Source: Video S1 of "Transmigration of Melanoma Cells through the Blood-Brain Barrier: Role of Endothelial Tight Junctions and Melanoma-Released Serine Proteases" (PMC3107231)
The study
The authors place melanoma cells on cultured brain endothelial cells, an in vitro model of the blood-brain barrier, and study how the tumour cells interact with this layer and whether and how they get across it.

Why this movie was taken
To follow individual living tumour cells over time. A2058 human melanoma cells were plated on top of a confluent layer of hCMEC/D3 (D3) human brain endothelial cells in a culture dish at 37°C. No drug or gene silencing is mentioned for this movie. Single-panel phase contrast, viewed through a microscope with a digital camera; no fluorescent marker, so grey levels do not report a specific molecule. Numbers printed in the frames mark individual cells; the text refers to numbered cells as melanoma cells, but does not discuss cell 4. One image every 5 min; 1 s of video is 50 min of real time. The file has 41 frames. No clock or scale bar is visible in the frames shown, and the time from plating to the first frame is not stated.

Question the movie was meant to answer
How do the shape, position and behaviour of individual melanoma cells change over time on the endothelial layer, and do cells differ from one another?

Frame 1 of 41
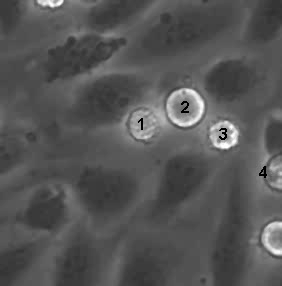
Two cell types meet here. The hCMEC/D3 brain endothelial cells form the floor: broad, thin cells spread against the dish, appearing as flat, dark bodies whose borders are hard to trace. In a brain capillary, such cells are sealed to one another by tight and adherens junctions, which restrict passage between blood and brain. A2058 melanoma cells lie on this layer, as tumour cells might after arresting in a vessel. To cross, they must adhere, build actin-driven protrusions and pass between or through endothelial cells. The movie asks how each tumour cell manages this, and whether all behave alike.

At this point the numbered melanoma cells are still round, with no long protrusions, so none has visibly spread. They already differ. Cell 2 is a smooth sphere, and its strong phase halo indicates a tall cell, probably held by little contact area. Cell 3 is smaller and knobbly, which suggests surface blebs, driven by cortical contraction or, less happily, by early damage. Cell 1, and what is visible of cell 4, are fainter and textured with a weaker halo; they may have begun to flatten or sink into the layer. A single frame cannot separate these options, or show whether any cell lies beneath the endothelium.

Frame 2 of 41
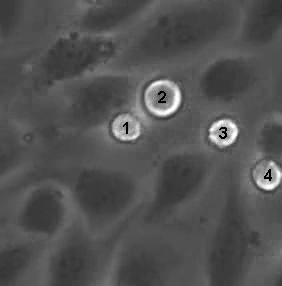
The melanoma cells are still only loosely held. Within five minutes, relative to the endothelial cells beneath, cell 2 shifts by about 0.6 of its diameter, cell 1 by nearly half and cell 4 by about a third, broadly the same way. None shows a leading protrusion, so they are more likely being carried or rolled by fluid on weak, short-lived contacts than crawling. Two unnumbered round cells also leave view, consistent with poor attachment. Cell 3 moves only about a fifth of a diameter, and not with the others, so it probably has firmer adhesion, although it has not spread.

Cell 3's surface is smoother, with a few knobs left. Blebs that retract suggest a living cortex in which actin and myosin reassemble under the bulging membrane, making early damage less likely. Cells 1 and 4 are now compact with a brighter rim, so my suggestion that they had begun to flatten or sink in is weakened; a focus change could contribute. No crossing has begun visibly.

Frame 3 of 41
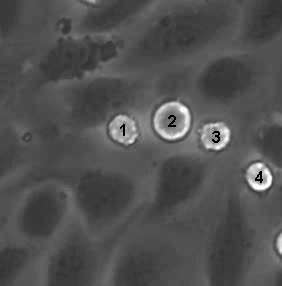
Melanoma cell adhesion now differs from cell to cell. Cell 2 is still smooth and spherical, yet it shifts by about two-thirds of its diameter toward cell 3, so its contacts must still be weak. Cell 1 hardly moves, and cells 3 and 4 shift by about a quarter of a diameter in a different direction from cell 2, so a single current carrying all of them fits less well than before. Local rolling or tugging at small contacts is possible. Cell 3 has now made two small moves in different directions, so its attachment is not as firm as I suggested.

Cell 1's smooth outline has become knobbly, and cell 3's knobs have returned. Their reappearance supports cycles of blebbing, probably driven by actomyosin pressure on a locally weak cortex. This may probe the endothelial surface, but without spreading it does not show invasion.

The granular, flat dark cell near cell 1 has also grown lobes along its edge. It could be a stressed endothelial cell or a tumour cell already within the layer; phase contrast alone cannot tell.

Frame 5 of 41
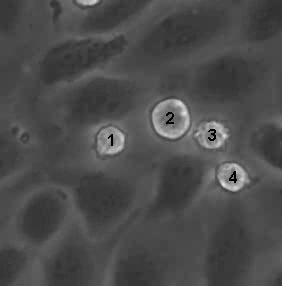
Cell 4 probably gave way at a weak contact. It barely moves in the first five minutes, then travels nearly a full diameter in the next five while its neighbours move less and the endothelial cells stay put. That is fast for crawling by a round cell with no leading edge, so rolling or release of a strained attachment is likelier. A small knob with a thin dark streak trails behind it, perhaps a membrane tether or retraction fibre still holding the surface. Cell 1 drifts about half a diameter, while cell 2 now almost holds its place, so its grip may have firmed.

Cell 1 has smoothed again except for one small corner, whereas cell 3 keeps short projections, now clustered on opposite sides. Weaker rims on cells 1, 2 and 4 could mean slight flattening, but a shared focus change is possible.

The granular dark cell has withdrawn its lobes and narrowed to a tapered end. That favours reversible blebbing over the progressive damage I raised earlier, although its identity stays open.

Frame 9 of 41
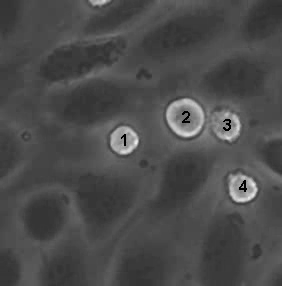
The melanoma cells are still rocking on weak contacts rather than crawling, and none has spread or begun to cross. Cell 4 first carries on about a third of a diameter in roughly its earlier direction, then jumps back by about 0.8 of a diameter, ending with short projections on its trailing side. These could be blebs or retraction fibres from a contact that has just let go. Over the 20 minutes all four cells end up displaced toward the same side, so fluid movement again looks plausible. Cell 2 shifts too, by about 0.4 of a diameter, which weakens my idea that its grip had firmed.

Cell 1 draws out to a point, the point changes side, and the cell then moves about half a diameter that way and rounds up. A brief pull is possible, but one instance proves little. Cell 3 stays knobbly, and its side facing cell 2 has become duller and fringed, perhaps low blebs or early flattening.

The second five minutes show virtually no change anywhere, probably a repeated image, so I would not read that as an adhesive pause.

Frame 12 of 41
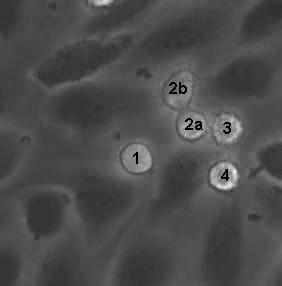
Cell 2 has divided. It remains a large smooth sphere, turns oval over about five minutes, and five minutes later two smaller cells, 2a and 2b, touch end to end roughly along that long axis. This fits anaphase elongation followed by cytokinesis, in which spindle forces separate the chromosomes and an actomyosin ring pinches the cell; the furrow itself fell between images. I earlier put cell 2's tall, smooth shape down to poor attachment, but mitotic rounding, which also loosens adhesion, now explains it better: in other cells, integrin adhesions are dismantled at mitotic entry (PMC9106588). The tumour cell can therefore proliferate on the endothelium before crossing it.

The daughters already differ: 2a is round, while 2b is oval and duller, possibly flattening. Cell 1 first jumps about 0.7 of a diameter, then stops drifting, and in the last five minutes it widens slightly and loses its bright rim. Because cell 4 stays bright, a focus change alone fits poorly, and early spreading is plausible. Cell 4 blebs all round, shifts nearly a diameter toward cell 3, then drops back by 0.4 of a diameter and smooths, while cell 3 keeps blebbing.

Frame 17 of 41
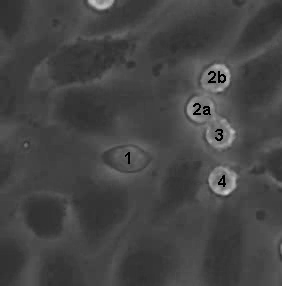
Melanoma cell 1 has stopped behaving as a loose sphere and is spreading, with a bias to one side. In about 25 minutes it becomes a spindle roughly one and a half times its former length. It first dulls, then pushes out away from the other tumour cells while its opposite end draws in a little, and finally tapers at both ends; its centre has moved about 0.4 of its original diameter. Its grey level now approaches that of the endothelium, so it is flatter, supporting early spreading over a focus effect. Integrin-type adhesions coupled to actin probably pull the advancing end outward. It lies between darker endothelial cell bodies, so it could be inserting at a junction, but phase contrast cannot show whether any part has passed below.

The other tumour cells stay round. Daughter 2b becomes round and bright again, correcting my suggestion that it was flattening; its oval shape was probably incomplete recovery from division. It shifts about 0.7 of a diameter in one five-minute step, still weakly held, while 2a comes to touch cell 3. Cell 3 keeps blebbing, and cell 4 resumes without spreading, so blebbing alone does not predict firm attachment.

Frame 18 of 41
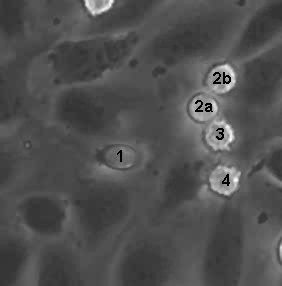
Melanoma cell 1 has gone from a spindle tapered at both ends to a lopsided shape, which makes its polarity clearer. Over five minutes one tip withdraws by about a quarter of the cell's length and that end becomes blunt, while the opposite end, facing away from the other tumour cells, carries a short, dark, thin protrusion that advances slightly. The cell body shifts the same way. This fits actin-driven extension at a front and actomyosin contraction at a rear whose adhesions have let go. A faint fringe beyond the blunt end could be a thin remnant of attached membrane or simply halo. The two-ended spindle I described was therefore not a stable anchorage, and the dark tip could be above the endothelium or entering it.

Cells 3 and 4 become more jagged, cell 4 nearly all round, suggesting stronger blebbing or short spikes, although sharper focus may exaggerate this. Cell 2a stays smooth and remains beside cell 3 at the same spacing; the apparent bridge between them has gone, and it may have been only overlapping edges.

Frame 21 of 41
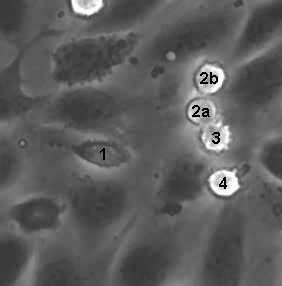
Melanoma cell 1 resumes spreading, but only after pulling itself together. In the first five minutes its rear draws in again and the body moves frontward by about a fifth of its length, leaving a shorter, brighter, partly rounded cell. Then the front advances by about half the cell's length over ten minutes while the rear holds. It becomes a longer, tapered spindle that has lost its bright rim, so it is flatter. Rear contraction followed by a front outrunning an attached rear points to actin-driven extension on new adhesions rather than passive drift, and supports the polarity I proposed. The cell lies almost level in tone with the endothelium and may be wedging into it, but entry below is not shown.

The others stay round. Cell 3 turns spikier, cell 4 smooths to one or two projections, and 2b drifts by about a third of a diameter, still weakly held. Sharper focus may add to their brightness.

Beside the granular dark cell, a pale, smooth-edged sheet widens steadily, probably a lamella, which would suggest that cell, if it owns the sheet, is living and motile.

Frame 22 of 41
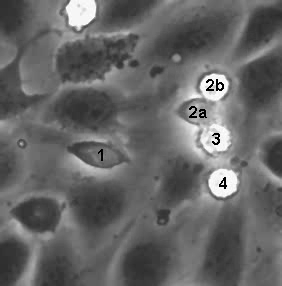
Melanoma daughter cell 2a has begun to spread, about 50 minutes after division. Within five minutes its round outline becomes a dull, tapered wedge, with its point directed away from 2b and 3. The round neighbours brighten over the same interval, so a focus change cannot by itself explain 2a's dulling; it has most likely flattened. New adhesions engaging an actin-driven front, as mitotic rounding is reversed, would produce this. The broad end blurs between its neighbours, so I cannot tell whether it is attached to them or only overlapped, or whether any part has entered the endothelium.

Sister 2b remains round and moves about a third of a diameter, so shared parentage does not synchronise firm attachment. Cell 3 loses its longest spikes and cell 4 its projections, again without spreading, which supports reversible surface activity.

Cell 1 keeps its spindle shape with little net movement, but its blunt rear has tapered, suggesting tension between attached ends.

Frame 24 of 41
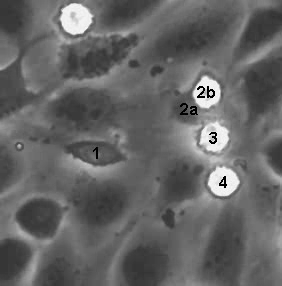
Melanoma daughter 2a has flattened so far that it almost blends into the endothelial layer. In the first five minutes its tapered point gives way to a broad, blunt edge and its tone darkens; in the next five, its bright surround fades and its border becomes hard to trace. The wedge tip was therefore a brief stage, not a lasting front. Adhesions and actin extending along a wide edge probably drive this, possibly helped by endothelial cells yielding at a junction. Because 2a now resembles the endothelial bodies in tone, insertion into the layer is plausible, but very thin spreading on top or passage below would look similar.

Sister 2b stays bright, then shifts by about a third of a diameter to overlap 2a and becomes slightly oval. It may be moving over its flatter sister or be tugged by a contact. Cell 1 creeps slightly frontward with a duller, rougher outline, short of 2a's blending despite its head start. Cells 3 and 4 remain round.

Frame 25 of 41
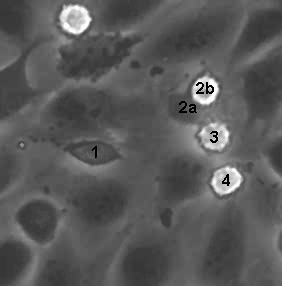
Melanoma daughter 2a stays flattened, so its spreading has now lasted beyond a single image. Its dull body extends slightly further away from 2b, consistent with adhesions holding while actin pushes its edge outward. A faint, pale area with a curved border lies on the other side of 2b, reaching toward cell 3. It could be a thin lamella of 2a passing under its round sister, or just endothelial cytoplasm. Whether 2a lies on, in or below the layer remains unresolved.

Cell 1's rear tip draws in by about a tenth of the cell's length while its front tip holds, so the spindle shortens. Rear contraction against an anchored front would do this, but this small step brings no net advance.

Cells 2b, 3 and 4 remain round. Their centres turn greyer together with the unnumbered round cell, so I read that as a focus change, not shared flattening. Cell 4 becomes angular and shifts only slightly, perhaps pulled by local contacts.

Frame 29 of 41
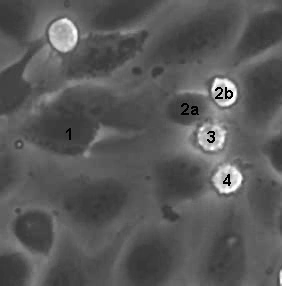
Melanoma cell 1 appears to have entered the endothelial layer. Over the first ten minutes its visible spindle shortens, mostly from the rear. It then shrinks in five minutes to a small rounded remnant at the edge of a broad dark area, and in the next five the remnant is gone. This fits cell contents passing into a flattened part spread within or below the endothelium, probably driven by actomyosin contraction behind and adhesion ahead. The shortening I read as rear retraction without advance was probably the start of this. The dark area overlaps an endothelial body, so rapid spreading on top or partial overlap remains possible. Its sharp new edge beside a bright strip may mark a displaced junction or retracting membrane.

Daughter 2a stays flat and becomes a well-defined dark oval, consistent with stable insertion. Its sister 2b, still round, moves off by about two-thirds of a diameter, exposing it. Cells 3 and 4 keep rough surfaces without spreading, so entry is strikingly asynchronous.

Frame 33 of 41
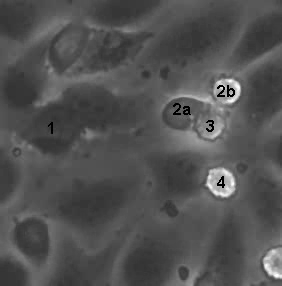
Two more tumour cells are losing their rounded form, so the switch to spreading continues cell by cell. Melanoma cell 3 starts to dull about 15 minutes in and, while still round and fringed with blebs, moves against or over 2a. Cell 4 stays bright, so focus alone does not explain this; cell 3 is probably flattening on new adhesions. The contact may help, but one case cannot show that.

The unnumbered round cell beside the granular cell changes faster. It dulls steadily, then becomes a dark, tapered oval fitted along that neighbour, as if inserting into the layer. The pale sheet next to it narrows to a wedge and vanishes as the cell extends there. My lamella reading is now less secure: it could have been a gap between cells that has been filled.

Cell 1's broad dark area persists, and the bright strip along its edge shrinks late, consistent with spreading or closure of a gap. Cell 2a's outline sharpens, so it may have thickened slightly. Cells 2b and 4 remain round.

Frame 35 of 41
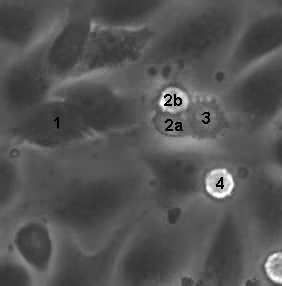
Melanoma cell 3 is now far into the switch it had begun. Within five minutes its centre greys, and in the next five it becomes a broad, dull patch, still somewhat lighter than the endothelium, while cell 4 stays bright and round. New adhesions probably let it flatten, and the row of beads along one edge could be remaining blebs or retracting membrane.

Its neighbour 2a does the reverse at first, shrinking to a more rounded, sharper-edged body pressed against cell 3. Its flattening was therefore not the stable insertion I inferred; cortical contraction or crowding could lift it again. Sister 2b travels about two diameters in ten minutes and ends over 2a's edge. Because cell 4 barely shifts, local rolling or tugging fits better than a shared current.

Cell 1 now shows as a spindle-shaped body bordering a second dark body, which favours a place beside an endothelial cell within the layer. The unnumbered cell beside the granular one loses its pale centre and matches the endothelium, consistent with further insertion. Passage below remains unproven for all.

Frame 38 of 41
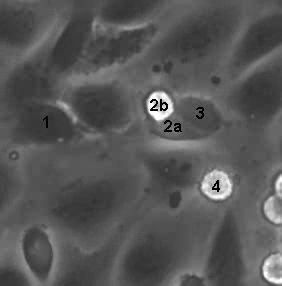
Melanoma cells 3 and 2a now settle side by side as one smooth, lens-shaped pair. Within five minutes cell 3 darkens while blebs still ring its edge; in the next five the fringe disappears, leaving a dark, smooth oval. Stronger adhesion and flattening probably take up the slack membrane and ease the cortical tension behind blebbing. Cell 2a lengthens along cell 3's flank, so the rounding I noted was transient. A pale line still separates them, and the bright band along 2a suggests some height, so the pair may be wedged into the layer rather than below it.

Cell 1 shortens at the end touching its dark neighbour, which becomes more oval, and a bright curved line opens between them. Rear contraction or a parting junction could cause this, so its place in the layer is still being remodelled.

Cell 2b shifts about half a diameter and, like cell 4, remains round: close contact with flattened cells has not been enough to trigger spreading.

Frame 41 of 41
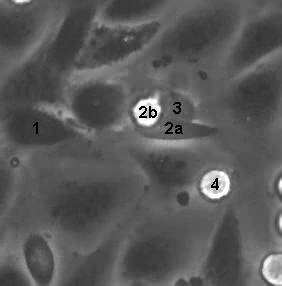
Melanoma cells 3 and 2a are coming apart, so the lens-shaped pair I described as settled was only a passing arrangement. They change little for five minutes; then cell 3's far end draws back by about half its length, fading toward endothelial tone. Cell 2a is left with a dark, tapered tip near the pair's former end, and a bright gap opens between them. Cell 3 probably retracts an edge by actomyosin contraction while 2a's tip stays anchored, perhaps along a junction. Both remain flat, so spreading continues to be remodelled.

The gap beside cell 1 widens into a ragged band crossed by dark strands, possibly retraction fibres or stretched contacts, as cell 1 tapers toward it. This favours parting cell edges, but not necessarily a breach of the barrier.

Daughter 2b puts out a short point toward cell 3, then one from a different side, perhaps early probing. Cell 4 is still round at the end, over three hours in: these tumour cells differ strongly in timing, and passage below remains unproven.

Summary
Brain endothelial cells form a flat, junction-linked floor, and a melanoma cell must grip it, spread by actin and adhesions, and pass through to cross. Taking frame 1 as time zero, for about 50 minutes all numbered tumour cells stay round, drifting on weak contacts and often blebbing. Cell 2 divides between 50 and 55 minutes. Cell 1 begins to dull at 55, is a spindle by 80 and moves away from the other tumour cells; it draws in its rear until 90, re-extends by 100, and its outline merges with the layer by 135–140. Daughter 2a flattens faster, from a wedge at 105 to endothelial tone at 110–115. Cell 3 starts to dull at about 155 and reaches endothelial tone by 180; an unnumbered cell makes the same change between about 140 and 170. Cell 2a partly rounds up again at 165, before cells 3 and 2a lie as a lens-shaped pair by 185 and partly separate by 200. A bright gap opens beside cell 1. Daughter 2b and cell 4 are still round at 200 minutes. Spreading thus starts cell by cell and keeps being remodelled, probably through shifting adhesion and contraction.

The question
The movie clearly shows that individual melanoma cells change shape and position, and that they differ. All four numbered cells are round in frames 1–9. Cell 1 is a spindle by frame 21, while its neighbours are round; by frame 29 cells 1 and 2a match the endothelium while 2b, 3 and 4 do not. By frame 41 cell 3 has also flattened, but 2b and 4 remain round. Sisters 2a and 2b differ despite a shared birth time. The movie only partly addresses crossing: flattening and loss of halo fit insertion into the layer, but phase contrast cannot separate this from thin spreading on top or passage below. In other work, melanoma cells tended to intercalate between brain endothelial cells before crossing by the paracellular route (PMC6433661), and uveal melanoma cells flattened within an endothelial layer for a long time before moving beneath it (PMC4266671), so insertion without passage below is a realistic reading.

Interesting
1. Cell 2 divides on the endothelium, and only 2a flattens within the movie. Division is certain; its influence on entry is a guess. Daughters might inherit unequal adhesion machinery, or meet different endothelial sites. Tracking many sister pairs with labelled integrins and junctions would separate these.

2. Daughter 2a blends in within 10–15 minutes, whereas cell 1 takes about 80, and cell 3 later flattens beside 2a, with 2b ending there too. For comparison, breast cancer cells took 40–60 minutes on average to incorporate into another endothelium (PMC4183660). A locally permissive junction, perhaps loosened by the first cell, could explain this. Confidence is low, since chance contact is possible. Confocal imaging with labelled VE-cadherin could show whether later cells favour sites already used.

3. The bright, strand-crossed band beside cell 1 appears as the neighbouring body becomes oval. Endothelial retraction is moderately likely; loss of barrier is unproven. A dark cell well away from the numbered tumour cells also narrows to a bright-edged oval late in the movie, so such changes need not be caused by tumour contact. A2058 cells did lower the impedance of a brain endothelial layer within two hours in other work (PMC6433661). Live junction labels, tracer leakage and ROCK inhibition confined to the endothelium would test this.

